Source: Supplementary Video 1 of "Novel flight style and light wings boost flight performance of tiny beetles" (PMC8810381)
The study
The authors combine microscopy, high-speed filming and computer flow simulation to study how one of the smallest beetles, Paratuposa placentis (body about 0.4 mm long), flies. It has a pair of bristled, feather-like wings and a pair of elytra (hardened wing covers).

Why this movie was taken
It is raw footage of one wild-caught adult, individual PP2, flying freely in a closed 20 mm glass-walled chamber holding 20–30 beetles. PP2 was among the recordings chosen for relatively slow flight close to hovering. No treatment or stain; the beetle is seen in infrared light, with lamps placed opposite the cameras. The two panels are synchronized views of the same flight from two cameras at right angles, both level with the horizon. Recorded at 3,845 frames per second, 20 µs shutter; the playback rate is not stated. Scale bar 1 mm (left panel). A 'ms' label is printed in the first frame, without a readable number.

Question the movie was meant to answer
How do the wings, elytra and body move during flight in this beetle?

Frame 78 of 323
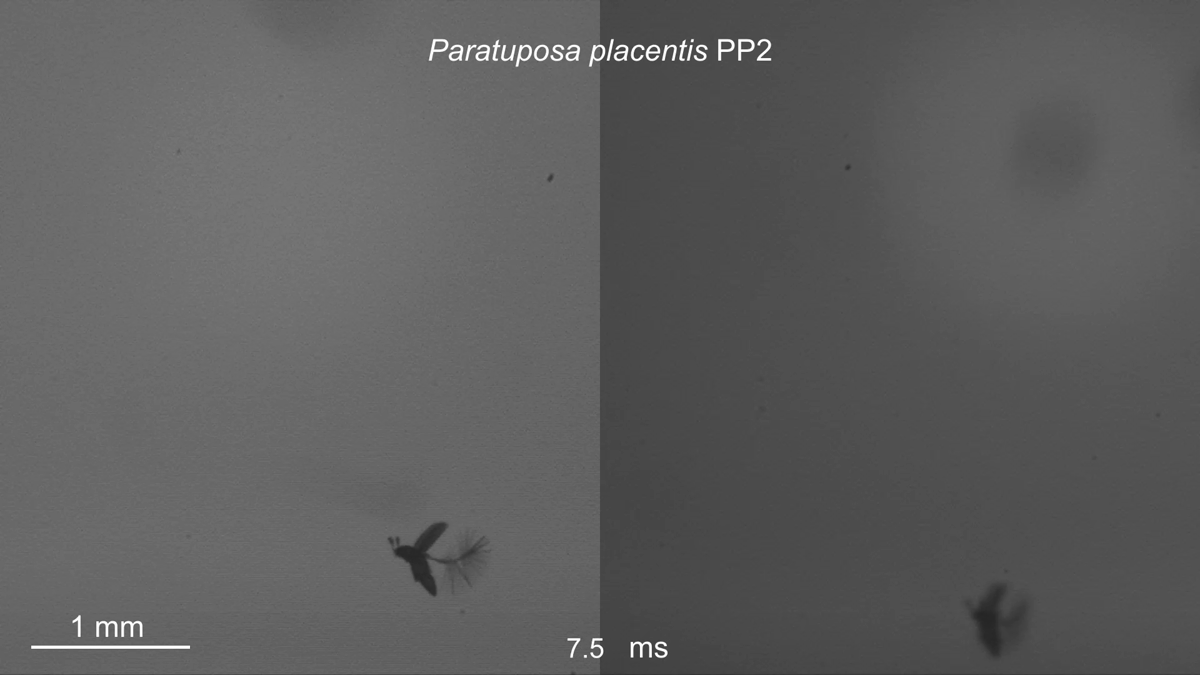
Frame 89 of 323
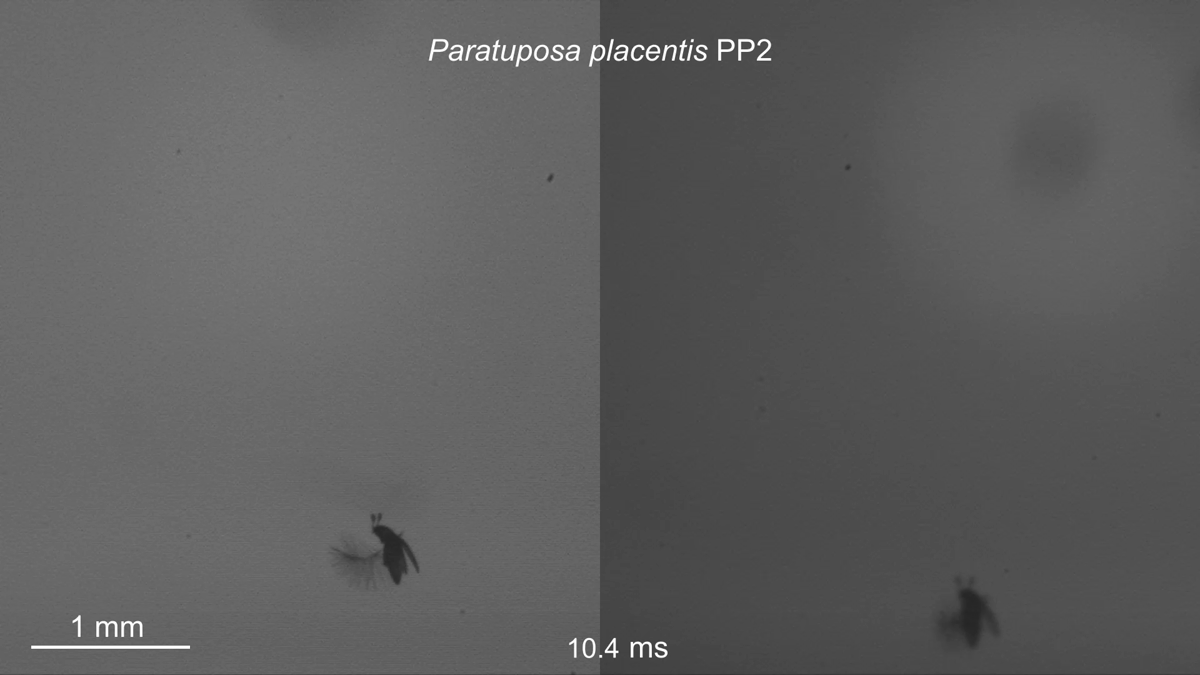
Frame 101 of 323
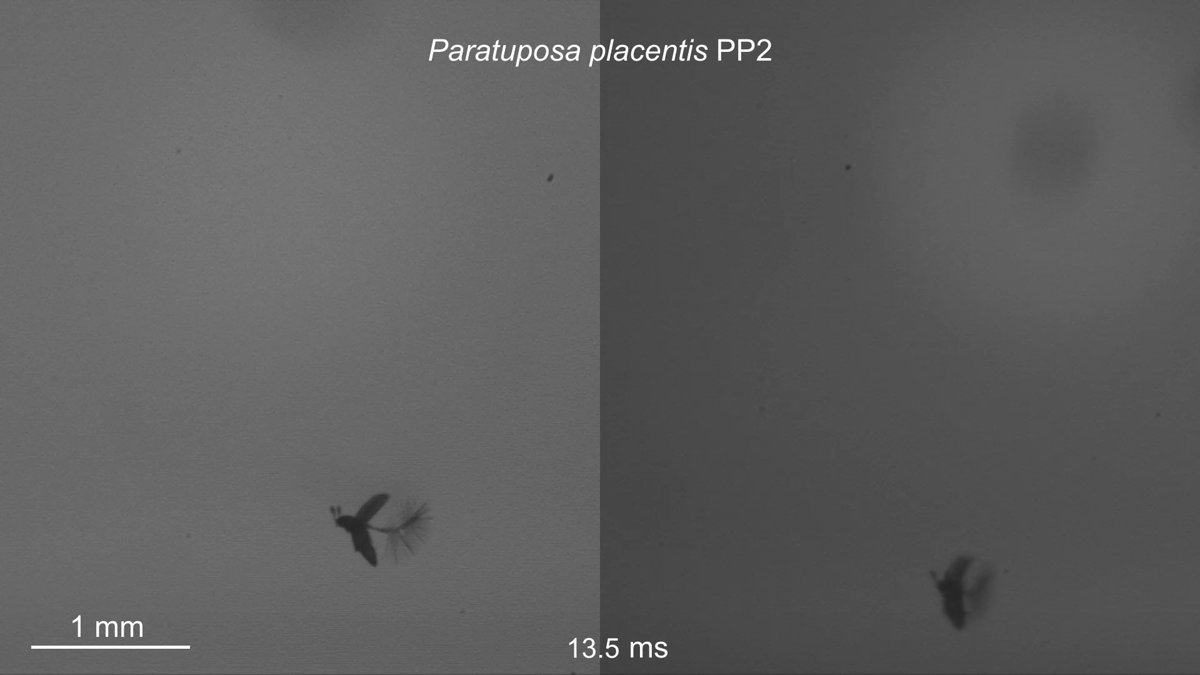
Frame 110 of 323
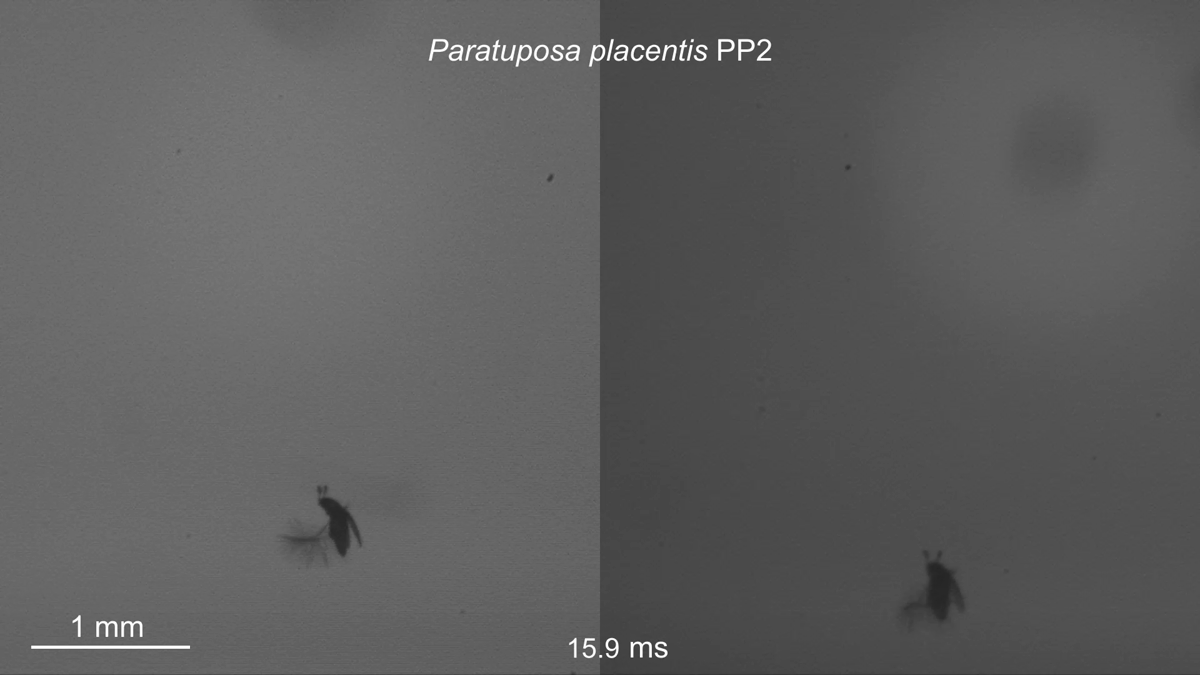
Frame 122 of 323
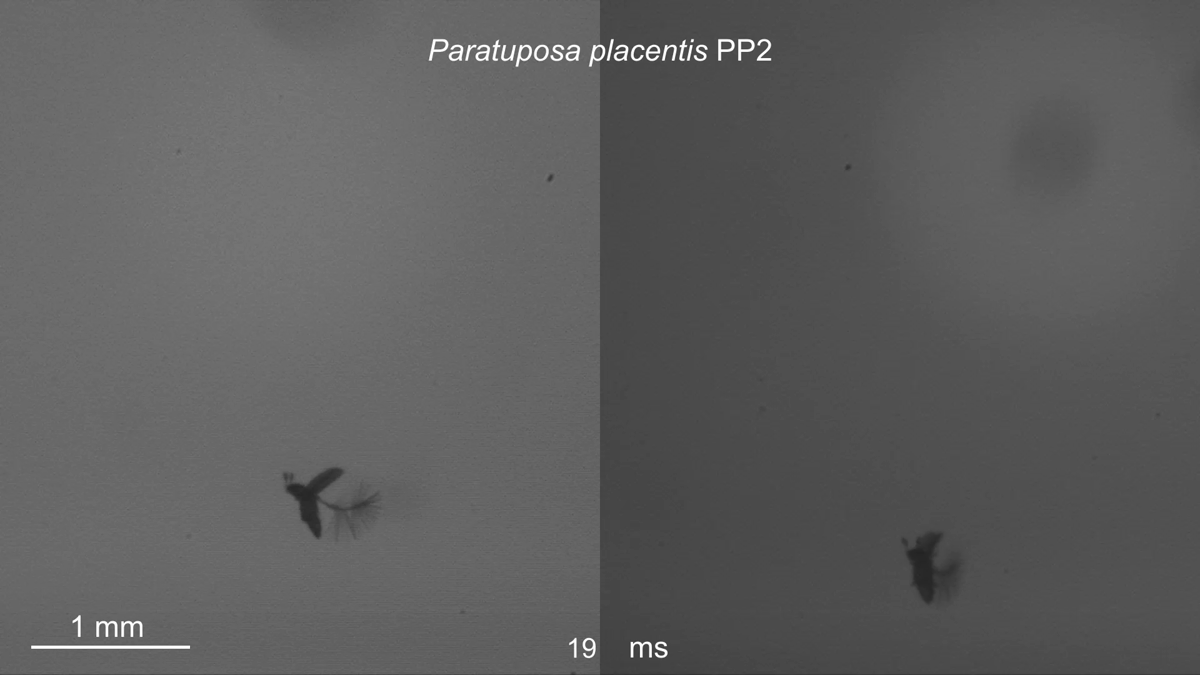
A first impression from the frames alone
Wings follow a wide figure-of-eight-like loop with two broadside descents and two steep, edge-first rises per beat. Seen: flat, thin-in-profile fans spread to both sides of the trunk in descent (frames 107, 140) alternate with steep fans, broad side in view, rising behind the back (101, 124, 214) or on the ventral side (91, 157, 223). Known: ordinary hovering insects mostly sweep back and forth and rely on lift. Inference: at a Reynolds number around 10, drag on broadside bristled fans probably carries much of the weight, with edgewise travel as cheap recovery.

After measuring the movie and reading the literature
Featherwing beetle's figure-of-eight beat: already the paper's result
This tiny beetle's feathery wings beat in a figure-of-eight, pushing down fast and flat twice per beat and rising slowly edge-first twice, exactly as the source paper reports, although on average drag carries only about a third of this animal's weight.

I did not measure blade angle in three dimensions or force, so the edge-first wording and the drag mechanism rest on the authors' reconstruction and simulation. What I could measure is the path of the lumped wing fans in two views.

That path is as the first reader described. In one beat the fans rise close together behind the back with their broad faces sideways, spread, drop as thin lines on both sides of the trunk, rise together on the belly side, spread, and drop again. In this flight the fan moves fore and aft once per 22 frames but up and down twice, rises for 62% of the time, and falls faster than it rises, about 312 against 187 mm/s.

Counted beat by beat in the side-on camera of all four raw flights, there are two descents in 35 of 36 beats, a longer rise in 35, a faster descent in 35, a thinner fan in fast descent in 36, and a self-crossing path in 36, exactly one crossing in 24. A U-shaped control path gives no crossing. The second camera agrees less: two descents in 34 of 35, longer rise in 28, thinner fan in 27, and smaller fan area in only 7. One view, PP4 camera 2, contradicts the reading on speed and thickness, probably because rising wings hide behind the trunk there. Beat rates of 173, 192, 191 and 184 Hz are close to the authors' values. Frozen frames were excluded.

The interpretation is partly right. The authors' simulation shows that drag makes the two upward peaks. But the wings also drag downward through the long recovery, so averaged over the beat drag supplies 32% of vertical force in this beetle, 16% and 21% in two others, and 60% only in PP12. Edgewise recovery is cheap at each moment but not free. The contrast with ordinary hovering holds for the motion: stroke deviation is 85 degrees here, against 9 and 16 in two larger beetles.

None of this is new. The figure-of-eight with power and recovery strokes is in the source paper's abstract, Figs 2 and 3, its Extended Data for four animals, flow slices and supplement. A referee argued that even the drag mechanism was foreseen by work on tiny wasps and thrips. Later papers cite the drag share and describe the same cycle in the family. The tests the first reader proposed were done by the authors. The observation is sound for these four flights, the mechanism partly so, and the interest as a discovery is low.

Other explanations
1. Ordinary back-and-forth sweep relying on lift: excluded for the motion (two large descents per beat in 35/36; deviation amplitude 85 degrees), about 2%. Lift still supplies 68% of mean vertical force in PP2.
2. U-shaped path without crossing: against it, a crossing in 36/36 camera-1 beats with a U-band control giving 0 and the authors' 3D path. For it, the number of crossings is noisy (exactly one in 24/36). About 3%.
3. Perspective or body rotation mimicking the loop: trunk drift was removed and the authors' 3D reconstruction shows the loop, but my second view alone cannot confirm a single loop, and PP4 camera 2 disagrees on speed and thickness. About 3%.
4. Frozen or spliced frames: excluded, about 1%.
5. Free edgewise recovery: only partly true; recovery drag is small at each instant but long-lasting and cancels most drag support.

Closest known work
Nearest: PMC8810381 (source, opened): same animal and same finding, with the 3D reconstruction and flow simulation the first reader asked for; it finds mean force mostly from lift in three of four beetles. Nothing is left as new.
PMC13435816 (passages read): cites this beetle's 32% drag share beside 50% in thrips and 70% in Encarsia formosa; models why drag-based strokes pay.
PMC8526166 (passages read): compares lift-based with figure-of-eight drag-based strokes in simulation.
PMC7547253 (passages read): earlier paper on Ptiliidae noting upper and lower claps and high attack angle in both half strokes.
PMC12403095 (passages read): power/recovery cycle in Ptiliidae.
Known only through citations: Cheng and Sun 2018, Lyu et al. 2019, Yavorskaya et al. 2019.

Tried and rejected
First segmentation crashed on the second movie after printing main-movie numbers; its opening step removed thin fans, so it was replaced in a check. It gave weaker contrast in camera 1 (height 0.406 against 0.385) and larger area in descent in camera 2 (0.052 against 0.041). Camera-2 area went against the reading in 28 of 35 beats; a likely reason, inferred, is that two spread wings are counted in descent while rising wings overlap or hide behind the trunk. PP4 camera 2 went against it on rise duration (0.44 of frames; longer in 1/6 beats), speed (1/6) and thickness (0/6); its tracks are valid in 119 of 138 frames and fans are lost behind the trunk, so I read it as occlusion, which is not proven. Frame-wise correlations of vertical velocity with thickness were weak or reversed in places: PP4 0.10 and -0.39, PP12 camera 2 -0.07.

